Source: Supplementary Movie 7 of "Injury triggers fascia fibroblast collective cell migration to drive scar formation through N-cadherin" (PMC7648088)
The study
The authors film fibroblasts of defined embryonic lineages in living mouse wounds and in cultured full-thickness tissue explants (2 mm punches, a model they call SCAD), and compare tissues from different body sites.

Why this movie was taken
It is the oral mucosa counterpart to similar films of back-skin explants. The tissue is a cheek (buccal mucosa) punch from a newborn Wnt1Cre;R26LSL-H2B-mCherry mouse, cultured with the buccal mucosa face up. Red is H2B-mCherry, marking nuclei of Wnt1-lineage cells, which the authors use to follow Wnt1-lineage fibroblasts. The green signal is not explained for this movie; the methods say second harmonic signal was also collected, so it may be that, but this is unsure. No drug treatment is mentioned. Single panel, multi-photon microscopy, z-stacks every 15 min. The supplement gives 72 to 96 h of culture; the printed clock runs from 0:00:00 to 19:45:00 (h:min:s). The length of the scale bar is not stated.

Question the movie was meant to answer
How do the labelled cells in the oral mucosa explant move over this period, in what directions, and does their arrangement change?

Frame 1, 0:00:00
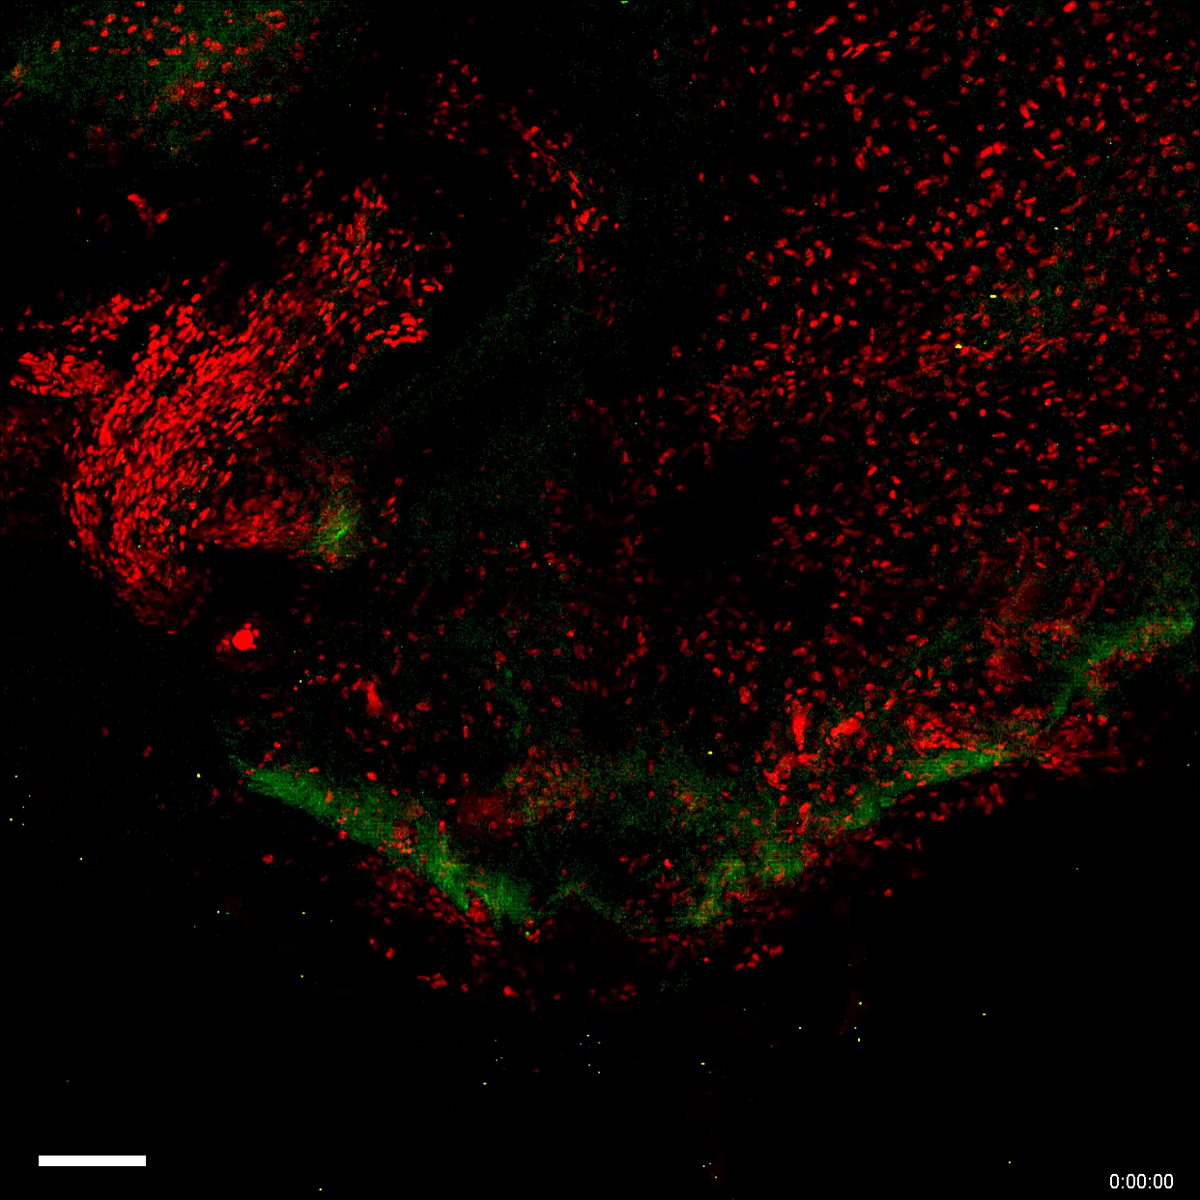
This cheek explant is a piece of connective tissue whose fibroblasts come largely from cranial neural crest, the Wnt1 lineage [PMC8350526], and H2B-mCherry reports their nuclei. These fibroblasts normally build and maintain the collagen-rich lamina propria and submucosa beneath the oral epithelium. Wnt1-Cre also marks Schwann cells and other crest derivatives, while epithelium, vessel lining and muscle fibres mostly lie outside the lineage, so some dark areas may be unlabelled tissue rather than empty space. Punching cut the tissue and released its tension, much like a wound, but that was about three days before this frame, so the immediate response is already past. In back skin, fascia fibroblasts answer injury by migrating collectively and dragging matrix with them, which contributes to scarring; oral mucosa typically scars less [PMC10461395]. The film asks whether oral cells also move together, or stay scattered.

At the start, the labelled cells already form two arrangements. Through much of the tissue, nuclei are separate and variably oriented, as expected of a loose fibroblast network. On one flank, elongated nuclei pack into a dense, curving, aligned bundle, perhaps a connective-tissue fold or a nerve rich in Schwann cells. Bands of the unexplained second signal, possibly fibrillar collagen, run along the tissue margin, one nearer the bundle and one below the open network, with labelled cells on both sides. A single frame cannot show migration, so this is the baseline.

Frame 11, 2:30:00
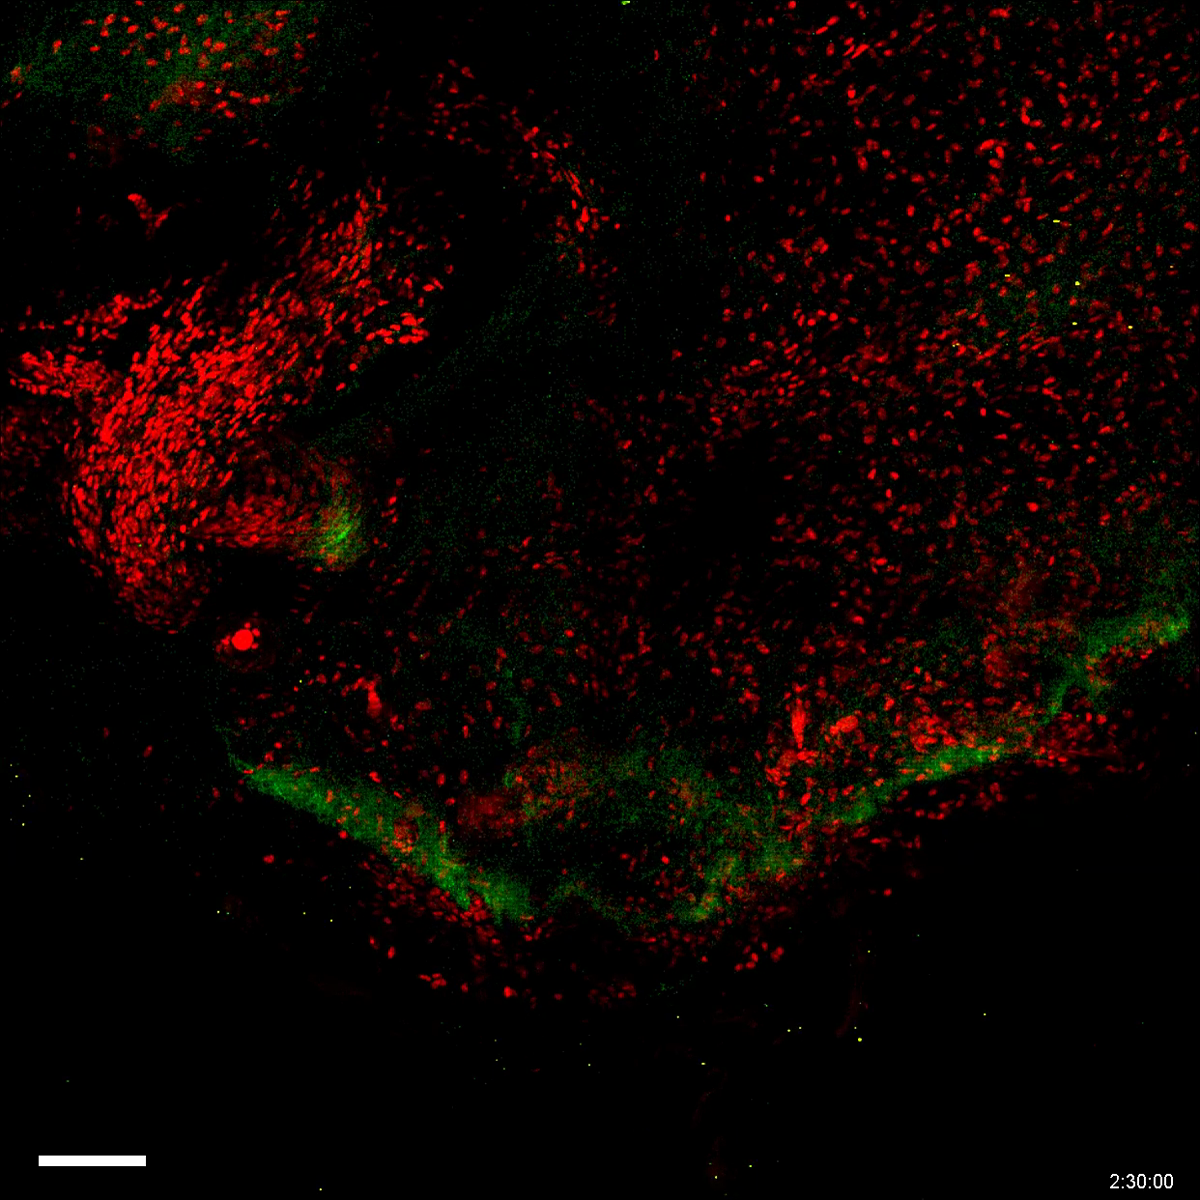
The loosely spaced Wnt1-lineage cells are shifting individually while the tissue around them largely holds its form. Over these two and a half hours, most nuclei in the open network move only about a third of a nuclear length and about one in twenty moves more than a full length, with only a weak tendency for neighbours to share a heading. That fits fibroblasts held by their matrix adhesions and making local adjustments, although small changes in focal depth could add to the apparent reshuffling.

The dense bundle is quieter still: its nuclei move roughly a tenth of a nuclear length, and its curve and alignment hold. The band nearer the bundle also stays put. Along the far band, below the open network, nuclei have begun to shift toward the tissue interior by about a third of a nuclear length. That is slight, but the stable bundle shows it is not drift of the whole explant. The wound is about three days old, so these cells have had time to build contractile machinery, yet no rapid collective advance is visible.

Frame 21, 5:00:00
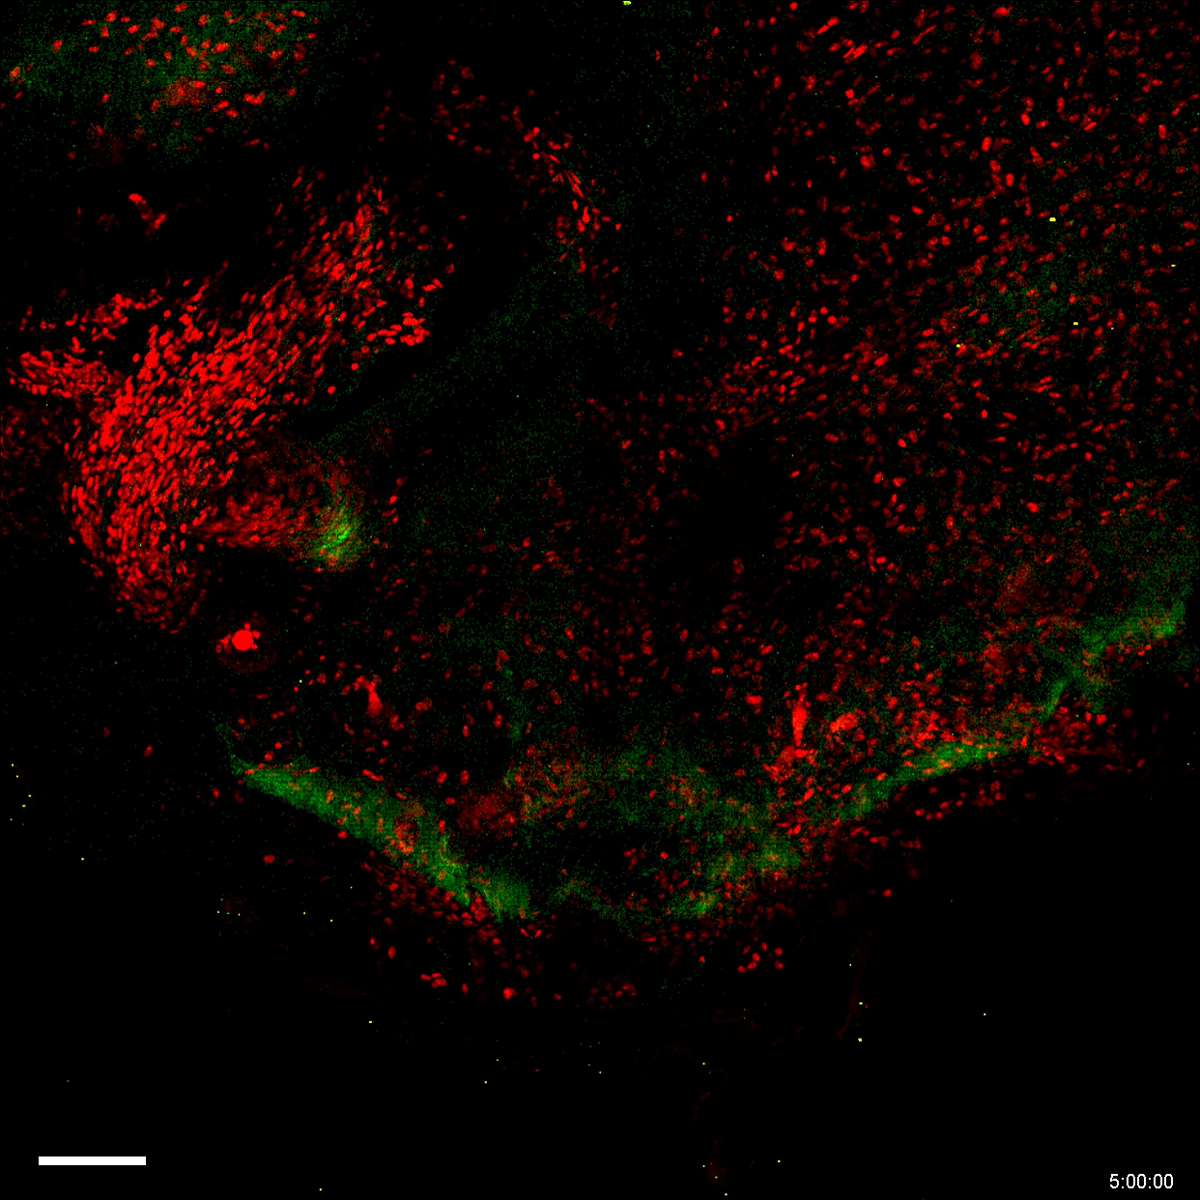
The Wnt1-lineage cells remain a scattered, weakly moving population five hours into the film. In the open network, nuclei mostly keep the same neighbours and move about a third of a nuclear length per two and a half hours. Since the start, about one in ten has moved more than a nuclear length relative to its surroundings. This suggests fibroblasts held by their matrix adhesions and making local adjustments rather than travelling.

Nuclei in the dense bundle hold their order even more closely, probably because tight packing and aligned matrix restrict them. The far marginal band behaves differently. Nuclei beside it continue to shift inward, now by about half a nuclear length or a little more since the start, and the band moves the same way, while the near band stays in place. If the band is collagen, cells and matrix are being displaced together, by cell traction, slow relaxation of the explant or a tilt. Part of its second signal, in the stretch toward the near band, is weakening, and the knot beside the bundle brightens by about a third. Such opposite changes in different places suggest that tissue depth is altering as well.

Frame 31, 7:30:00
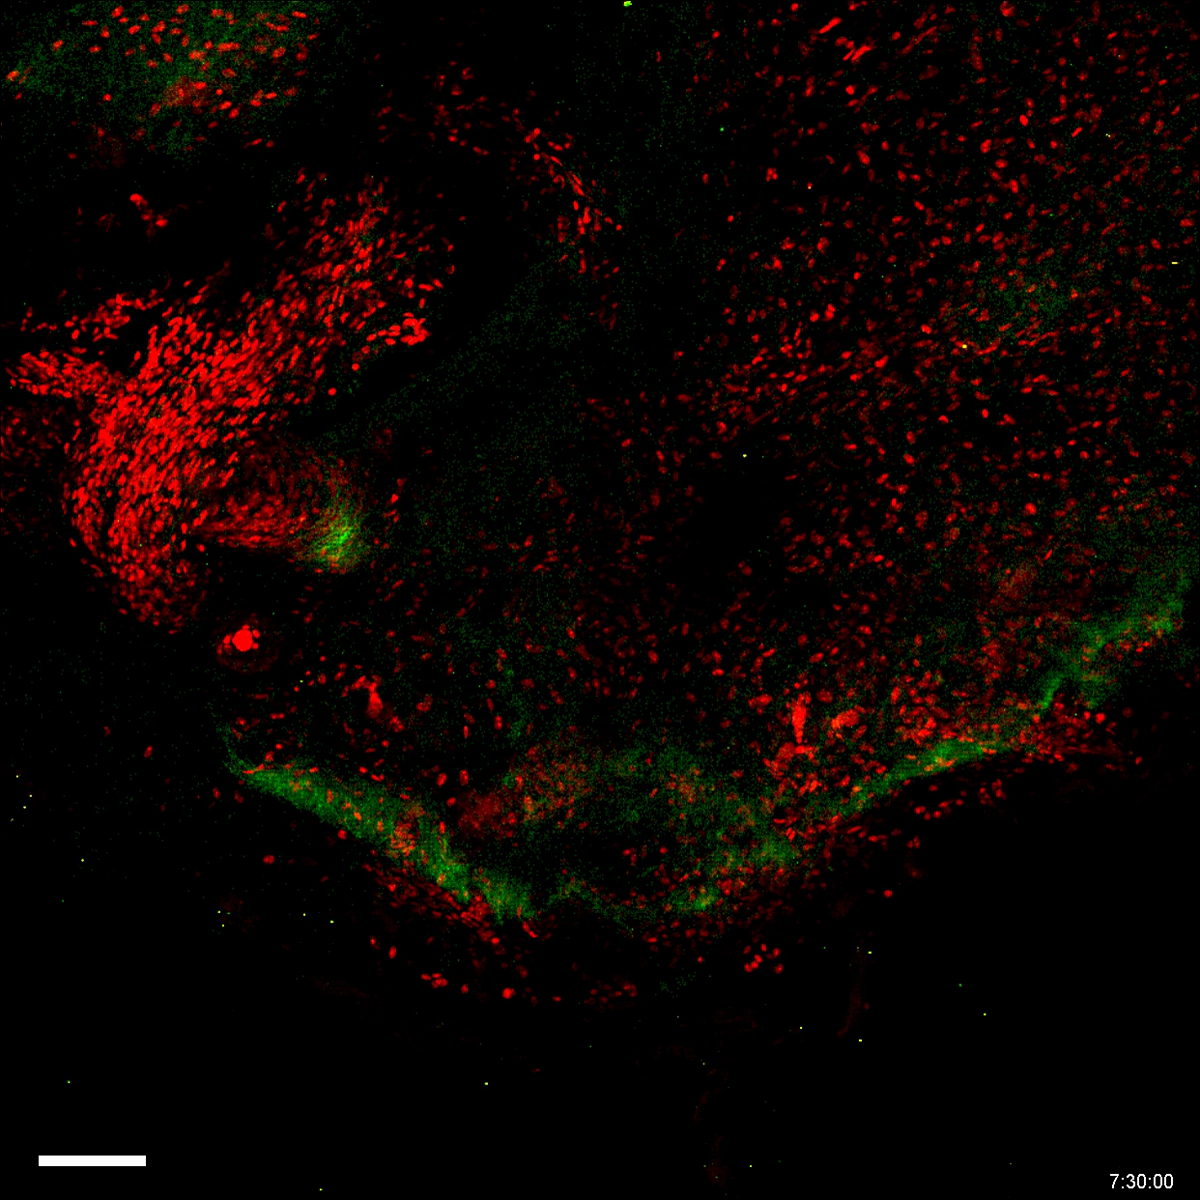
The Wnt1-lineage cells show no streaming at seven and a half hours, but the tissue is not mechanically still on the side away from the bundle. In the open network, nuclei make small shifts and turns, about 0.3 nuclear lengths since the last note, and few have left their neighbours. Fibroblasts migrating persistently elsewhere often cover several nuclear lengths in this time, so most of these cells are probably anchored, testing and remodelling their adhesions rather than travelling.

The dense bundle keeps its curve, alignment and brightness, and nothing disperses into the dark tissue alongside. Along the far marginal band, nuclei again shift inward by about a third of a nuclear length, reaching roughly one length since the start. Neighbours there now share a heading more than elsewhere, and the band is carried with them. Loose rounded cells lying just outside it have barely moved, so the margin is moving relative to its surroundings. Slow, shared displacement of cells and band looks more like deformation of the tissue than like cells crawling through it, though a change of depth could contribute.

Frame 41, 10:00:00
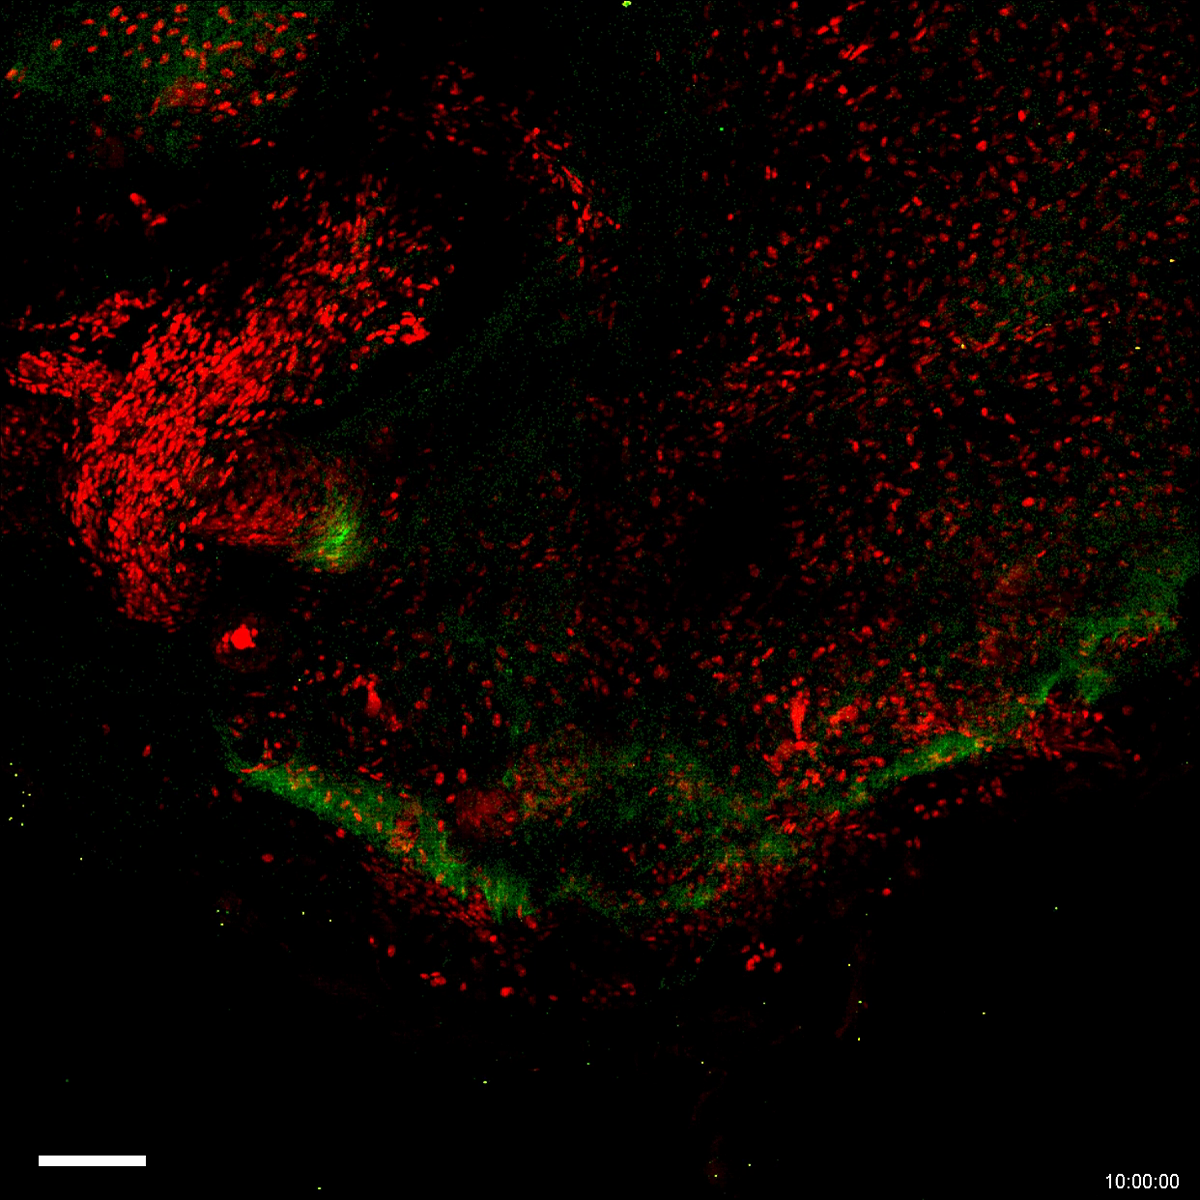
The Wnt1-lineage cells around the far margin are now clearly being displaced together, while those in the dense bundle stay in place. By ten hours nuclei next to the far marginal band lie about one and a half nuclear lengths farther inward than at the start, and the band itself about one. Nuclei in the part of the open network above that band drift the same way. A very small shift of the whole field adds about a tenth of a nuclear length in this interval, too little to explain the difference between the two sides.

The band's outer end, which began as a kinked piece, is straightening into a diagonal, and a lobe of second signal has become distinct beside its junction. If this is collagen, matrix and cells are moving as one piece, by traction or relaxation. Myofibroblast contraction is possible after more than three days of culture, but nuclear labelling cannot show it. The knot of second signal beside the bundle holds its position while continuing to brighten, so changing depth may also contribute.

Most nuclei keep smooth outlines without widespread fragmentation, which argues against mass death but does not prove the cells are fully active.

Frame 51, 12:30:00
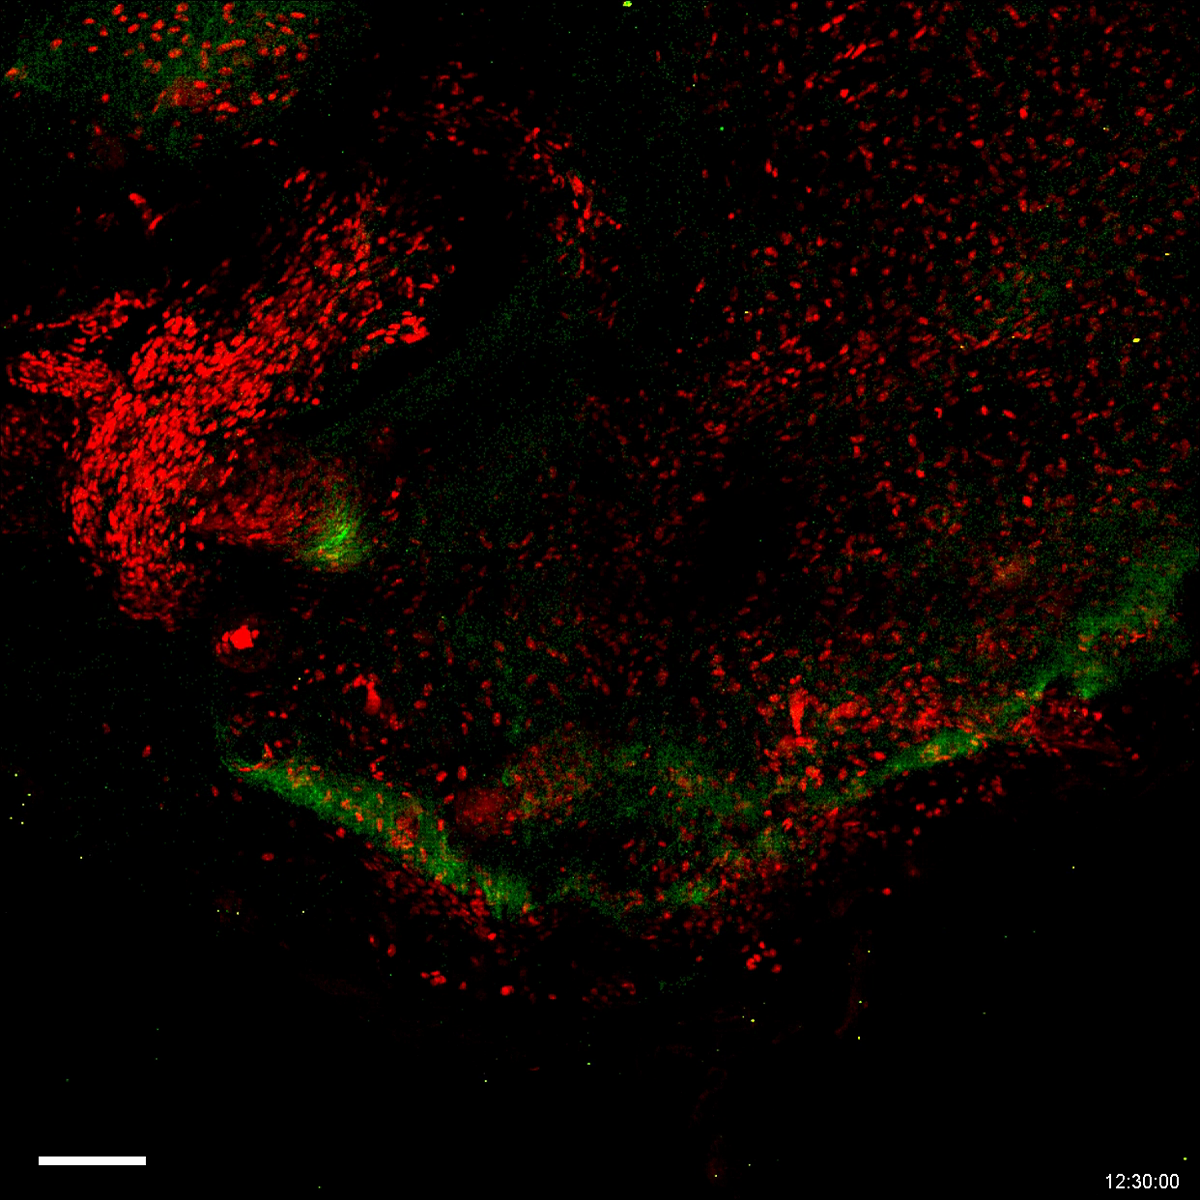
The Wnt1-lineage cells in the dense bundle behave as a bounded tissue compartment, while the tissue on the opposite side keeps deforming. Inside the bundle, nuclei shift by about a tenth of a nuclear length without a common heading, and the curve and outer borders hold. The cluster at its edge, facing the dark gap, stays in place and no cells bridge that gap. Cell-cell contacts, aligned matrix or a surrounding sheath probably restrain them, or the gap may offer little to grip.

Nuclei along the far marginal band move inward by another 0.4 nuclear lengths, with neighbours sharing that heading. On the far side of the strip, nuclei bordering the large unlabelled area in the open network have started to shift the opposite way, toward the band, by about a third of a nuclear length, and that area moves slightly with them. Motion from both sides suggests mild compaction of the tissue between, though crowding there is not yet measurable. The unlabelled area is carried along rather than being filled by migrating cells. The band's outer end keeps straightening and its lobe of second signal brightens.

